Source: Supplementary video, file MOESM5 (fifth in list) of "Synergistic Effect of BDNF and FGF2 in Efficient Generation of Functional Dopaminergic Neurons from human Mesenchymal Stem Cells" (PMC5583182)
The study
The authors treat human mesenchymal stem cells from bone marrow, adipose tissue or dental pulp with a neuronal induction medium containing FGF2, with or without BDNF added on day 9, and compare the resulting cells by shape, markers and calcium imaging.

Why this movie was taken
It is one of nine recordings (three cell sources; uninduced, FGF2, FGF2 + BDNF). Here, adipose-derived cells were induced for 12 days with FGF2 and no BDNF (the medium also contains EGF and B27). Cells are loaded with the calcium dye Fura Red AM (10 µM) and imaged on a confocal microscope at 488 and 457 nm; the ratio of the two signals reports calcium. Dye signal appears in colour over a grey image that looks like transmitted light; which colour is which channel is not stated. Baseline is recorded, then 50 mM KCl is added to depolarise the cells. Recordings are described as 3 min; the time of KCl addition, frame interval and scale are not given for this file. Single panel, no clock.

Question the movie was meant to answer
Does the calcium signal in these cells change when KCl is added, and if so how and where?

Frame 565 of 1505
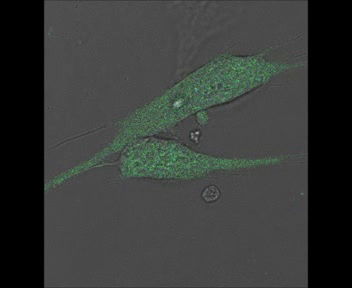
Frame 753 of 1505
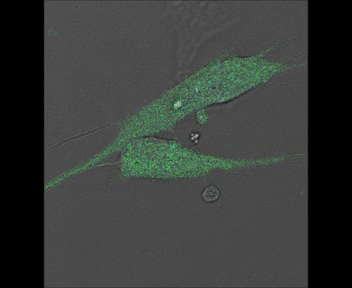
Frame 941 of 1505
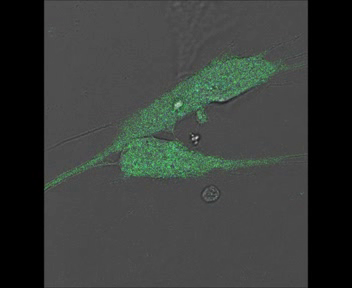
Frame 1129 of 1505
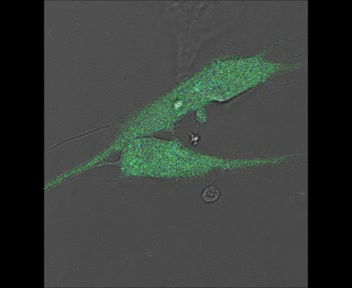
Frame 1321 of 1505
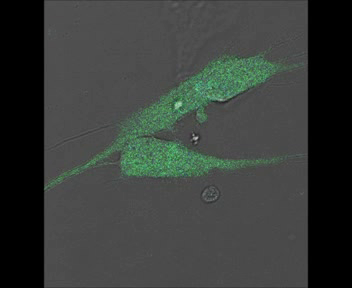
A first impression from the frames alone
Both Fura Red channels nearly double together, the wrong pattern for a calcium rise alone. Frames: both bodies climb smoothly and end about 80 to 90% above baseline. Both channels rise, and their balance shifts by only about 11% (measurements from earlier notes). Established: calcium binding lowers Fura Red emission excited at 488 nm, while 457 nm lies nearer the crossover. Calcium should therefore separate the channels and cannot raise the 488 nm signal. Inference: most of the brightening is probably more dye per optical section, and calcium can account only for the small balance shift. Three sources could do this: a focal move; cells thickening as they contract; or water loss, if the KCl was added without osmotic compensation. On an ideal osmometer view, an extra 50 mM KCl takes about 300 mOsm to about 400, concentrating dye by at most about a third, so shrinkage alone would not reach 80%. If brightness were read as calcium, this recording would overstate the response.

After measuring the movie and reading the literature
Both dye colours brighten together, unlike calcium
In one movie both cells (2 of 2) nearly doubled in both colours of the calcium dye with no separate shift between colours, so the brightening is probably more dye in view (cause untested: focus, cell shape or water loss) and not a calcium rise alone.

Untested first: the deposit has no z-stack, volume dye, isosmotic control, calibration or raw channels, so what follows about cause is inference.

The observation holds in 2 of 2 cells. Both bodies brighten smoothly from about frame 500 to about 1050, green by 1.8-1.9 times and blue by 1.9-2.1. Processes rise much less (1.1 and 1.36 times), so the reader's 'thicker processes' is too broad. The grey image does not carry the rise and nothing is clipped.

A calcium rise alone does not fit. Fura Red excited at 488 nm dims with calcium (established), yet both channels climb. The 11% balance shift need not be calcium either: brighter parts of these cells already have a higher blue-to-green ratio before KCl, and that relation predicts 0.289 at the end against 0.293 seen. The test has limits: at matched brightness end blue is 4-7% lower in four bins, while the fitted slope is slightly steeper. A small ratio change is not excluded.

More dye per optical section is the best reading, about 65%. Two sources compete and I cannot separate them. Focus: 5 of 5 off-cell structures change above noise late in the movie, and the fern-like one tracks the fluorescence (correlation 0.99). Against it, empty patches correlate 0.74 and 0.64, two structures change too early, and a round particle keeps its contrast. Shape or water loss: the outline at a relative threshold shrinks 11%, and in MOESM6 2 of 2 cells brighten in both channels while visibly narrowing, with off-cell change at noise, though that field has little off-cell material to judge by. Against it, field-integrated signal rises about 1.75 times, more than thickening or the ideal osmotic limit would give.

In the four other distinct recordings, 18 of 18 regions move in the same direction in both channels, 8 up, 9 down, 1 flat. Falling cells may be losing dye or gaining calcium; untested. MOESM6 may also contain a real ratio change.

The paper plots a ratio only. Its trace for this condition has a brief spike to about 0.40; the movie's field-wide ratio peaks at 0.273 in that period, which could reflect a different region or raw data. MOESM7 and MOESM8 are identical in 7 of 7 sampled frames, so one dental-pulp video is wrong.

The nearest opened paper, PMC4388375, already states the principle that more dye lifts all channels and ratios cancel it. This is an ordinary confound, worth noting only for this dataset.

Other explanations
1. Water loss as the sole cause: about 10%. Ideal limit about x1.33 (reasoning), seen x1.8-2.1; onset is about 300 frames after the apparent addition. As a contributor it is included above.
2. Calcium rise alone: about 5%. Calcium lowers 488 nm-excited Fura Red emission (established; a check shows opposite-direction signals, at 406 and 532 nm). Both channels rise in 2 of 2 cells.
3. Calcium fall raising both channels, if 457 nm is on the calcium-free side of the crossover: about 8%. I found no excitation spectrum in an opened paper, so it is not excluded; no ratio shift argues against it. The reverse (calcium rise lowering both) could fit the falling cells in MOESM2 and MOESM8, as could dye loss.
4. Laser, detector or display gain: about 7%. Transmitted background rises only 72.6->76.7 and the cells differ by about 90 frames; in MOESM2 some cells rise while others fall.
5. Overlay scaling made the rise: about 5%. Cannot be tested without raw channels; the grey channel does not carry the rise.
A mixture with some calcium change is not excluded. In MOESM6 the baseline line does not predict the end ratio (0.257 predicted, 0.338 observed; matched G 84-101: 21.98->24.75), so a true ratio change may exist there, though the B-G relation is curved.

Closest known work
Nearest opened: PMC4388375: platelet aggregation raises all dye channels to a similar extent and ratioing Fluo-4/Fura Red cancels it. Same principle; differs in cells, dye pair and instrument. PMC4383592 (opened): Fura Red by flow cytometry, one signal rises as the other falls; that divergence is absent here. PMC10380586 (opened): hypertonic shrinkage followed with calcein, where fluorescence fell slightly; shows the needed control, opposite sign. PMC4190371 and PMC7565008 (opened): same group's assay; no focus or volume control in the passages read. PMC7711227 (opened): osmotic effects of very high KCl. PMC5072694 (opened): Fura Red excited at 458 nm, no crossover found. PMC7318612 (abstract only): z-motion correction with a second channel. What is left as new: only that this deposited recording shows the known confound, and that two deposited files are duplicates.

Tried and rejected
Focus as the main cause was my first reading; lowered after finding that empty patches also correlate with G (0.74, 0.64) and that MOESM6 brightens with off-cell change at noise. The +11% ratio shift as calcium residue: not needed, since the baseline relation predicts it. Unregistered process ROIs gave false dips; replaced after registration. Fern and fibre boxes first overlapped the cells; redone with cells masked. No correction notice found.

